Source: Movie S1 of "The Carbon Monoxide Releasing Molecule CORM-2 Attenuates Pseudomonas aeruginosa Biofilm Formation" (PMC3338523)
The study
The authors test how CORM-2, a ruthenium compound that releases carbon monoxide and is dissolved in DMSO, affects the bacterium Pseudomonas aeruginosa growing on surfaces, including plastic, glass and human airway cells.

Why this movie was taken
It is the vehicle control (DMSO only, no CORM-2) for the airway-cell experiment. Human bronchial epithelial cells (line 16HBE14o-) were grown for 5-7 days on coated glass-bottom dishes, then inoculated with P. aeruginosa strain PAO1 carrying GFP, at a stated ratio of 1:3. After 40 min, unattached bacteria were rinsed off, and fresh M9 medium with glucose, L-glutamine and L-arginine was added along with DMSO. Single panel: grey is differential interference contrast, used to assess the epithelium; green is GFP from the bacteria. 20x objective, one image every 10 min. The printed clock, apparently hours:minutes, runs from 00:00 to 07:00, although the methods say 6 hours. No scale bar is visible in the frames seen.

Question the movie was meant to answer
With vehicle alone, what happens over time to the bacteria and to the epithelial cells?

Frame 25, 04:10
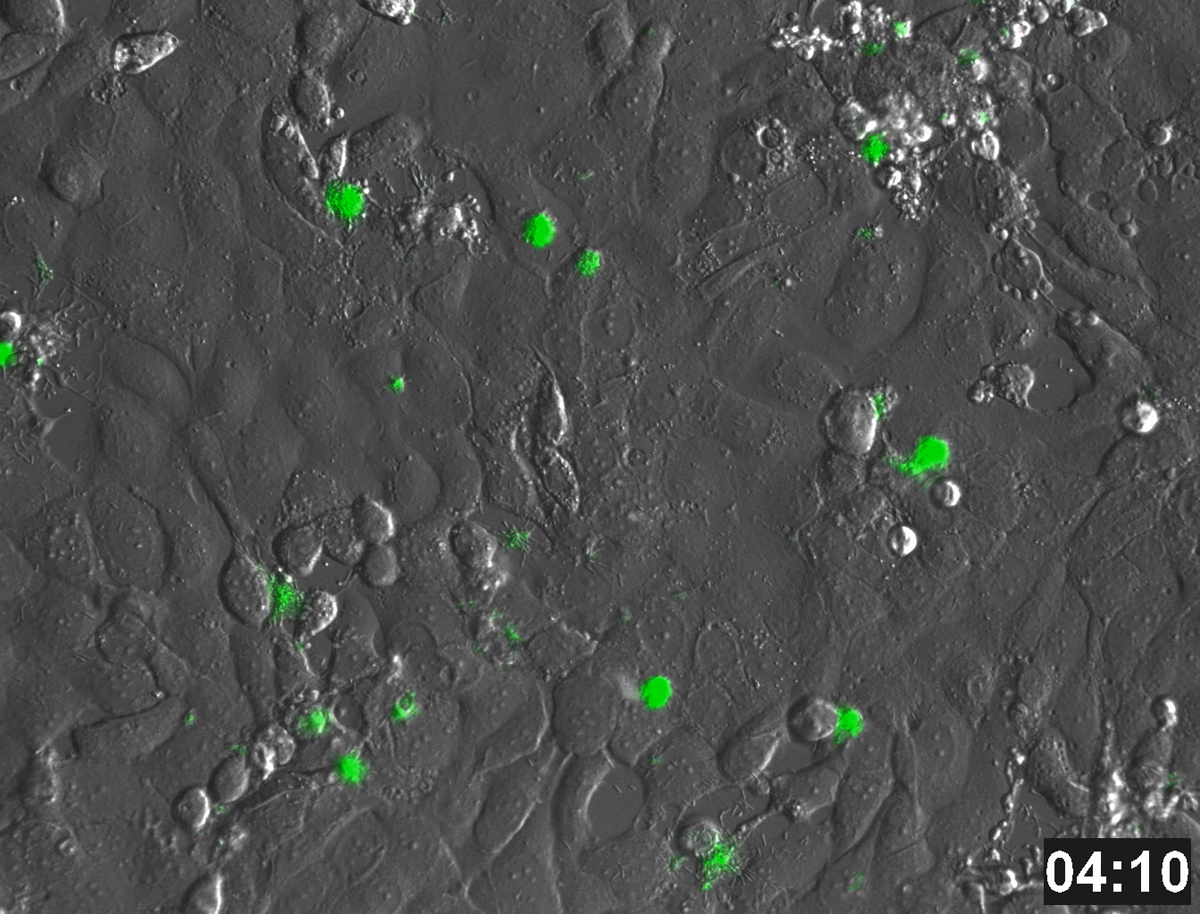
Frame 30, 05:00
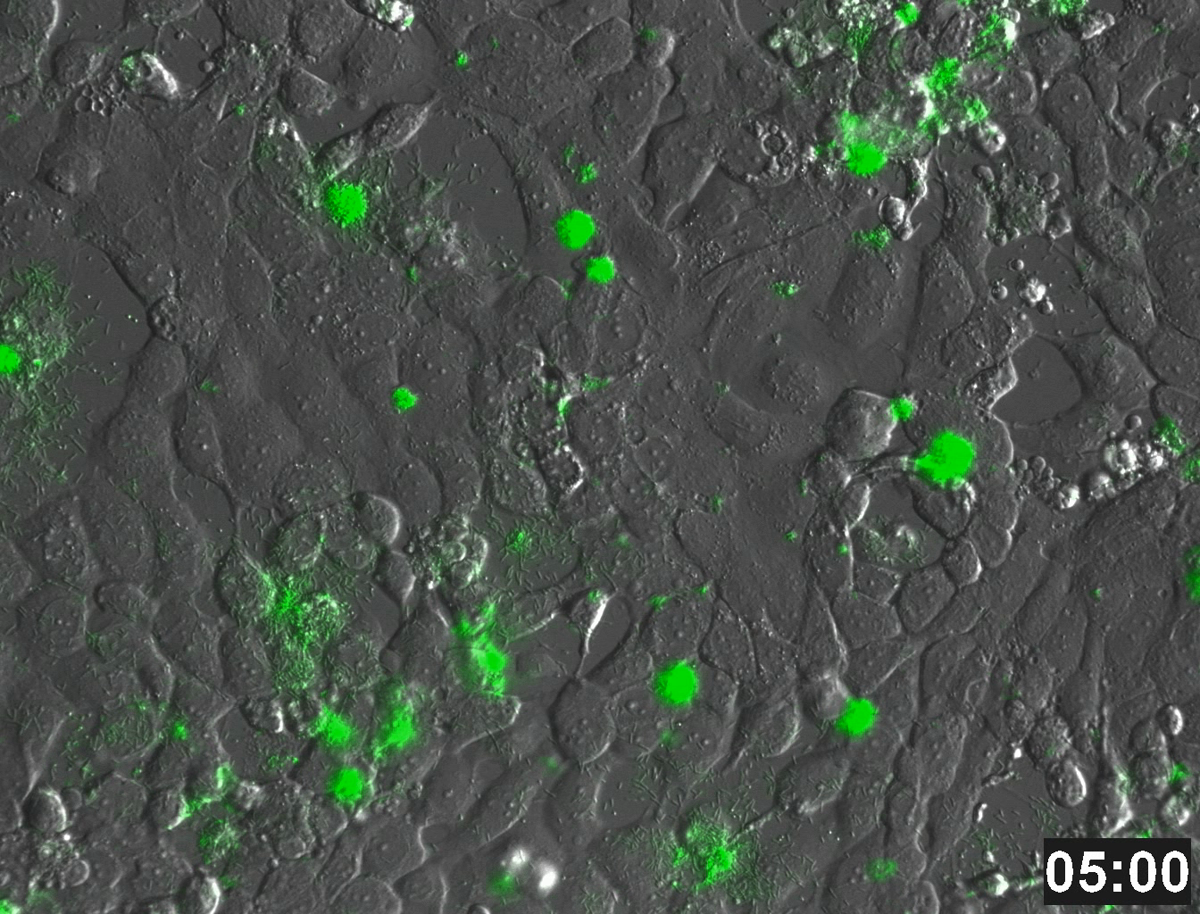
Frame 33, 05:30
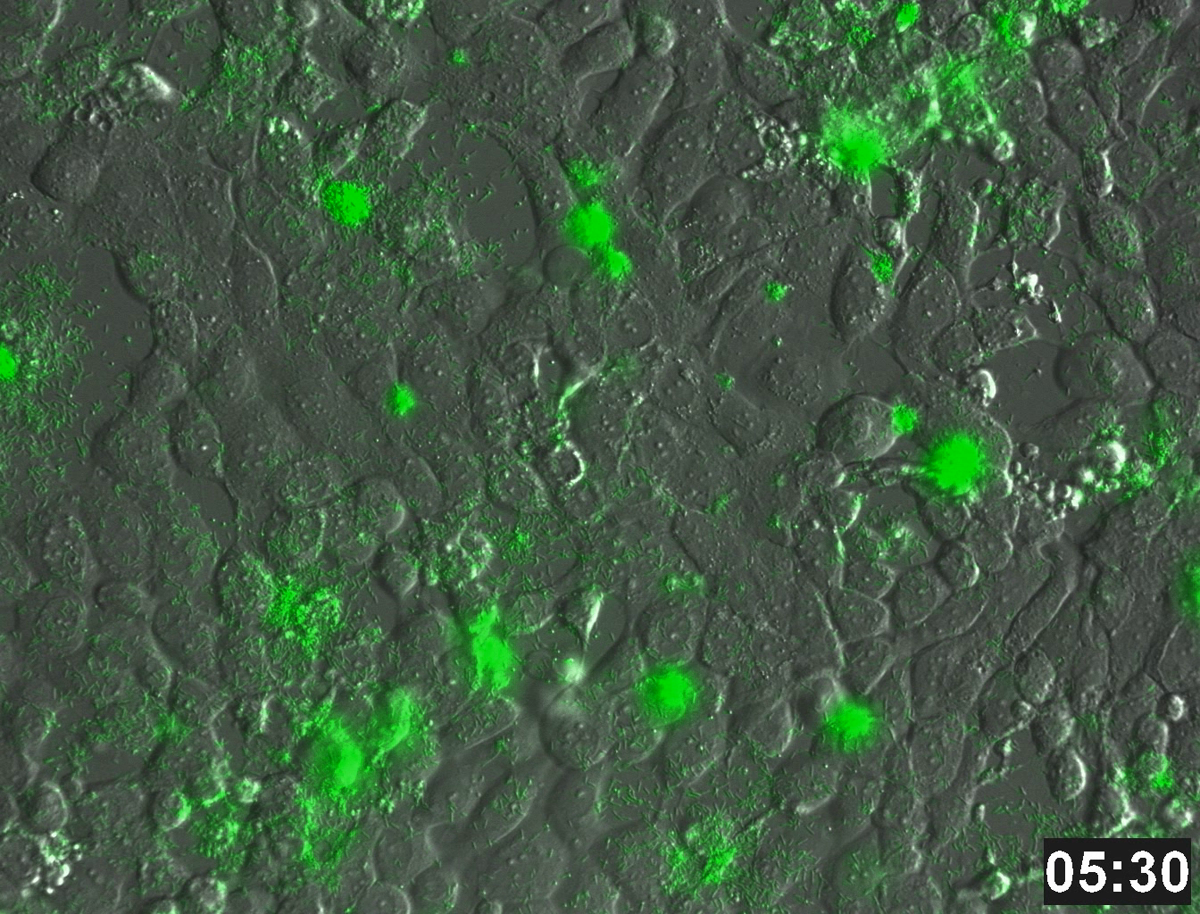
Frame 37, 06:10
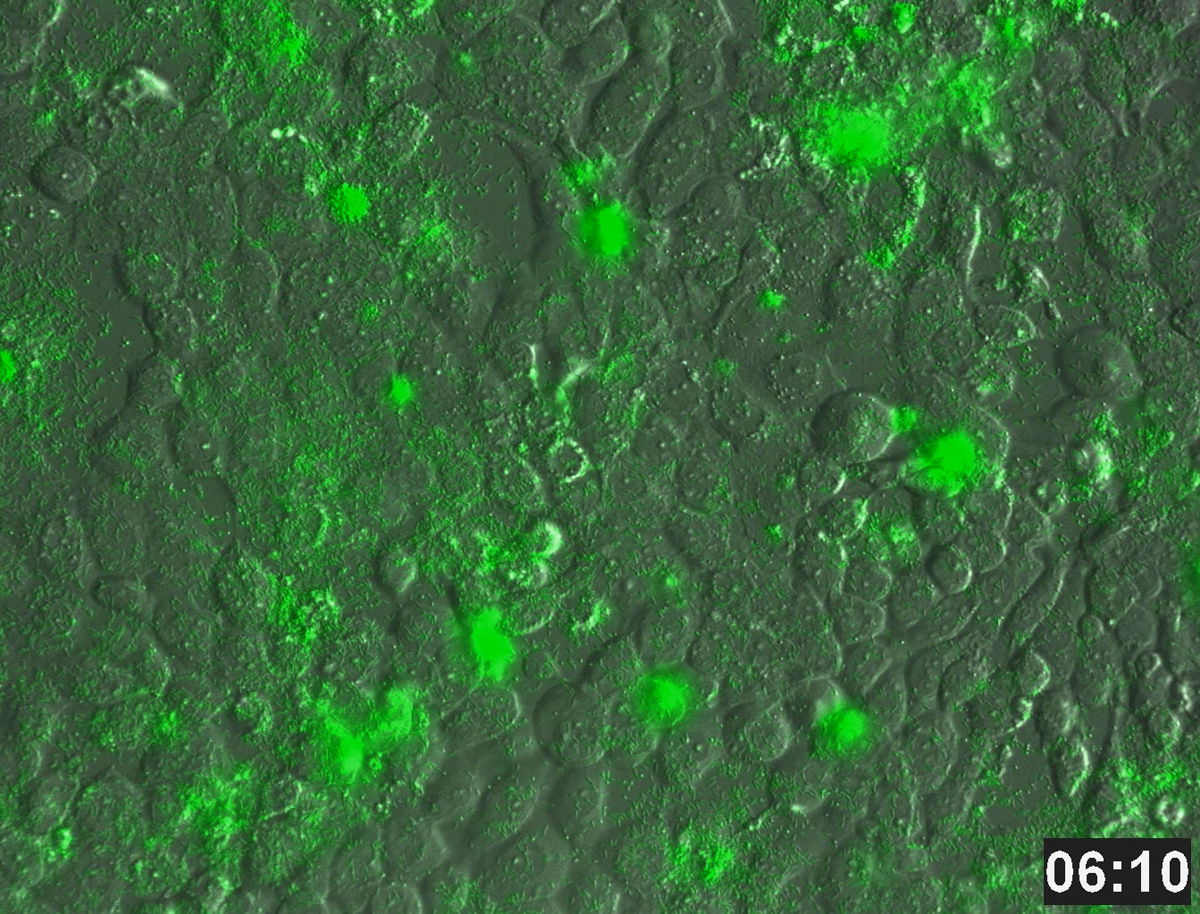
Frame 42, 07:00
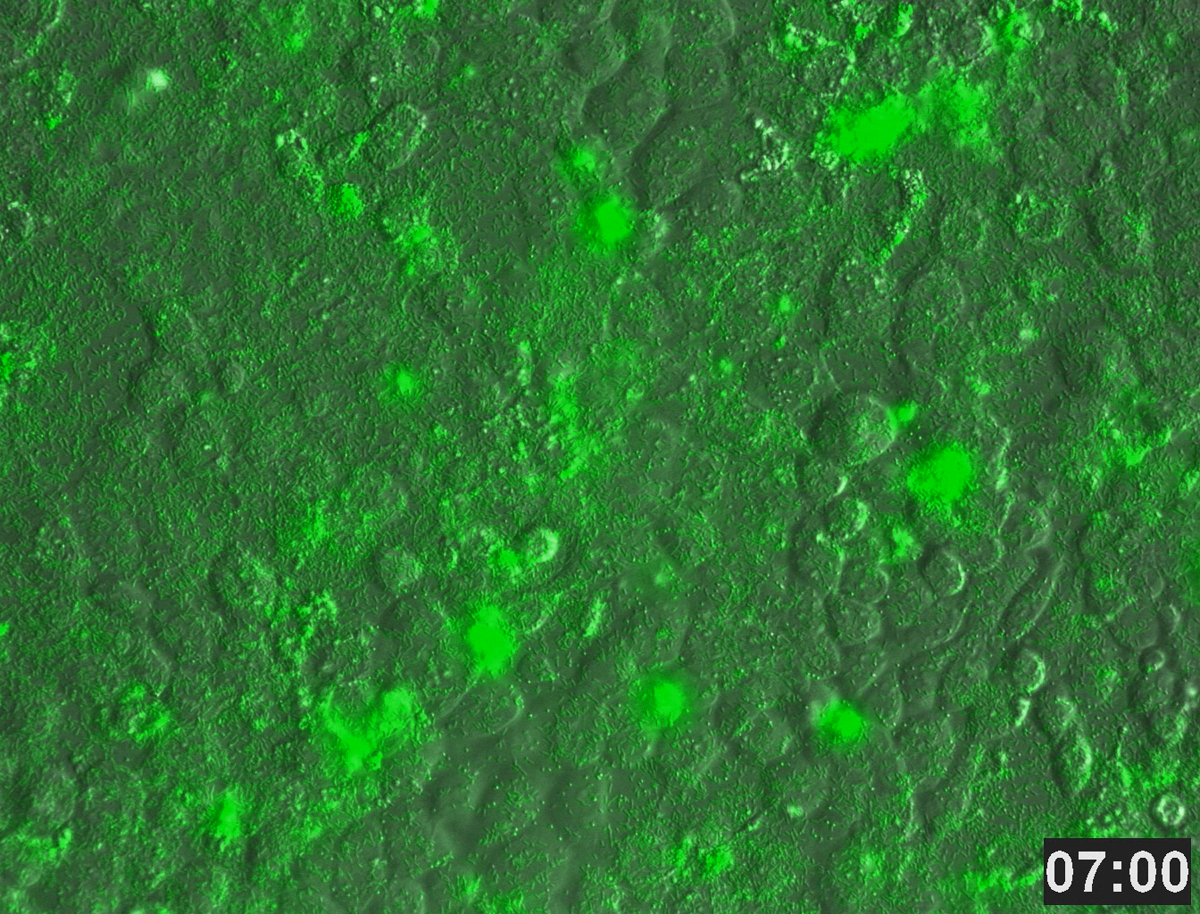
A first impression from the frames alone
A dense PAO1 network forms along host cells and disperses within one or two intervals. Seen: dense patches form over upper-left cells at 06:10, become a network partly following cell outlines at 06:20, and are replaced by a more even scatter at 06:30. Inference: division and death cannot both build and remove such a pattern in 10-20 min, so rods probably gathered and left by motility, or a raft settled and detached. The compact colony beside it loses its core over the same period and could be a source. Chemotaxis to leaking host borders, collective surface motility and flow are all possible.

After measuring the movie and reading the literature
Bacteria briefly crowd a patch of airway cells
In one 10-minute frame bacteria crowd onto a patch of airway cells and are evenly scattered again in the next; this may be bacteria swimming to leaking cells, as already described at scratch wounds, but whether these cells were leaking was not tested.

Whether the host cells were leaking, and whether the bacteria swam to them, cannot be tested with these files: there is no death dye, rod track, motility mutant or flow bead, and images are 10 min apart.

What is seen is one large burst. At 06:20 green roughly doubles over a patch at the upper left, and by 06:30 it is back near the surrounding level (core 33.9, 66.5, 45.5; ring 45.5, 48.8, 49.7). Nothing shifts or changes focus. The field grows only 12% and 6%, so bacteria must have come and gone.

The first reading needs three corrections. At 06:10 the patch was poorer in bacteria than its surroundings; the bright areas then were other bursts. One traced border is followed, but the patch as a whole does not match earlier cell relief. The neighbouring colony lost about 2% of what appeared.

Smaller bursts occur, 33 in frames 32-41, but the detector also finds 10 one-frame dips, so many are uncertain. Movie S2 shows none, with too few bacteria to test.

Evidence for a host trigger is mixed. At the main burst the DIC relief changes more than in almost any other window, after being ordinary (0.48 against 0.74). All 21 matched bursts off debris lie below their matched median, but only 7 clearly, and 6 of 21 clearly with ordinary relief before. Against it, the relief at the main site stays unstable afterwards, as a moving lawn over intact cells would give; the change is not concentrated where bacteria crowded; and 180 of 196 windows with strong DIC change had no burst. I therefore give 55% to chemotaxis to leaking cells, 85% to motile gathering of some kind.

The source paper does not report it. Fig. 4 stops at 06:00, and the enlarged panel D shows no network there; Figs 3, 5, S1 and S2 do not bear on it.

The likeliest behaviour is known. In PMC4816407, PAO1 flocks to dying scratch-wounded bronchial cells, peaks at 2-5 min and mostly disperses by 15 min, using chemotaxis and flagella. What remains new is one burst without a scratch, late in infection, with one border followed. Propidium iodide at seconds per frame, beads, and che, pctABC and fliC mutants would decide it.

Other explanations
Shares are judgements. 1. Motile gathering in or on opening junctions or contracting but living cells: about 17%. For: 1 border followed; DIC change. Against: density is back to that of the neighbourhood next frame.
2. Raft or sheet settled then swept off by convection: about 12%. For: one frame, no flow marker. Against: follows a host border, no displaced copy seen.
3. Collective or pili-driven surface motility without attractant: about 10%. For: host leakage unproven and most DIC changes draw no burst. Against: gathering and leaving so fast fits swimming better (inference).
4. Focus change exposing an existing layer: about 3%. Against; ring unchanged.
5. Release from the adjacent colony: about 3%. Against: mass balance, about 2%, with clipping as caveat.
6. Division and death: excluded on timing.

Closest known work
NEAREST, opened: PMC4816407, Schwarzer 2016. PAO1-GFP on bronchial CFBE41o- cells migrates massively but transiently to scratch wounds (from 20 s, peak 2-5 min, mostly gone by 15 min), to dying and not long-dead cells, needing che genes, pctABC and flagella. Same: species, strain, kind of host cell, transience, even scatter afterwards. Differs: needle wound, 20-s frames, propidium iodide. It cites Dacheux 2001 (macrophages killed by type III secretion) and Uhlman and Jones 1982 (Salmonella, HeLa); neither opened.
Left as new: one burst without a scratch in a late infection, with one border followed.
PMC5158079, opened: binding to extruded apoptotic and necrotic cells at junctions; adhesion, not a transient.
PMC11168685, opened: potassium-directed movement and biofilm on airway cells; no 10-min burst in passages read.
PMC6703432, abstract only: pili-driven motility inside epithelial cells.

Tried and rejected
Focus, drift, gain (none). Colony as source (about 2%). Whole-patch alignment with outlines (null). Continuity with 06:10 patches (none). Dip control for the burst detector (12 dips v 42 bursts, so small bursts are less certain). Converse test, DIC change without burst (180 of 196). Coarser DIC band to suppress rods (10 of 29, same conclusion). Dim v bright pixels (change not confined to crowded pixels). S2 as negative control (too few bacteria). My first version's claim of repeated host-cell collapse was narrowed: most bursts do not individually show it.

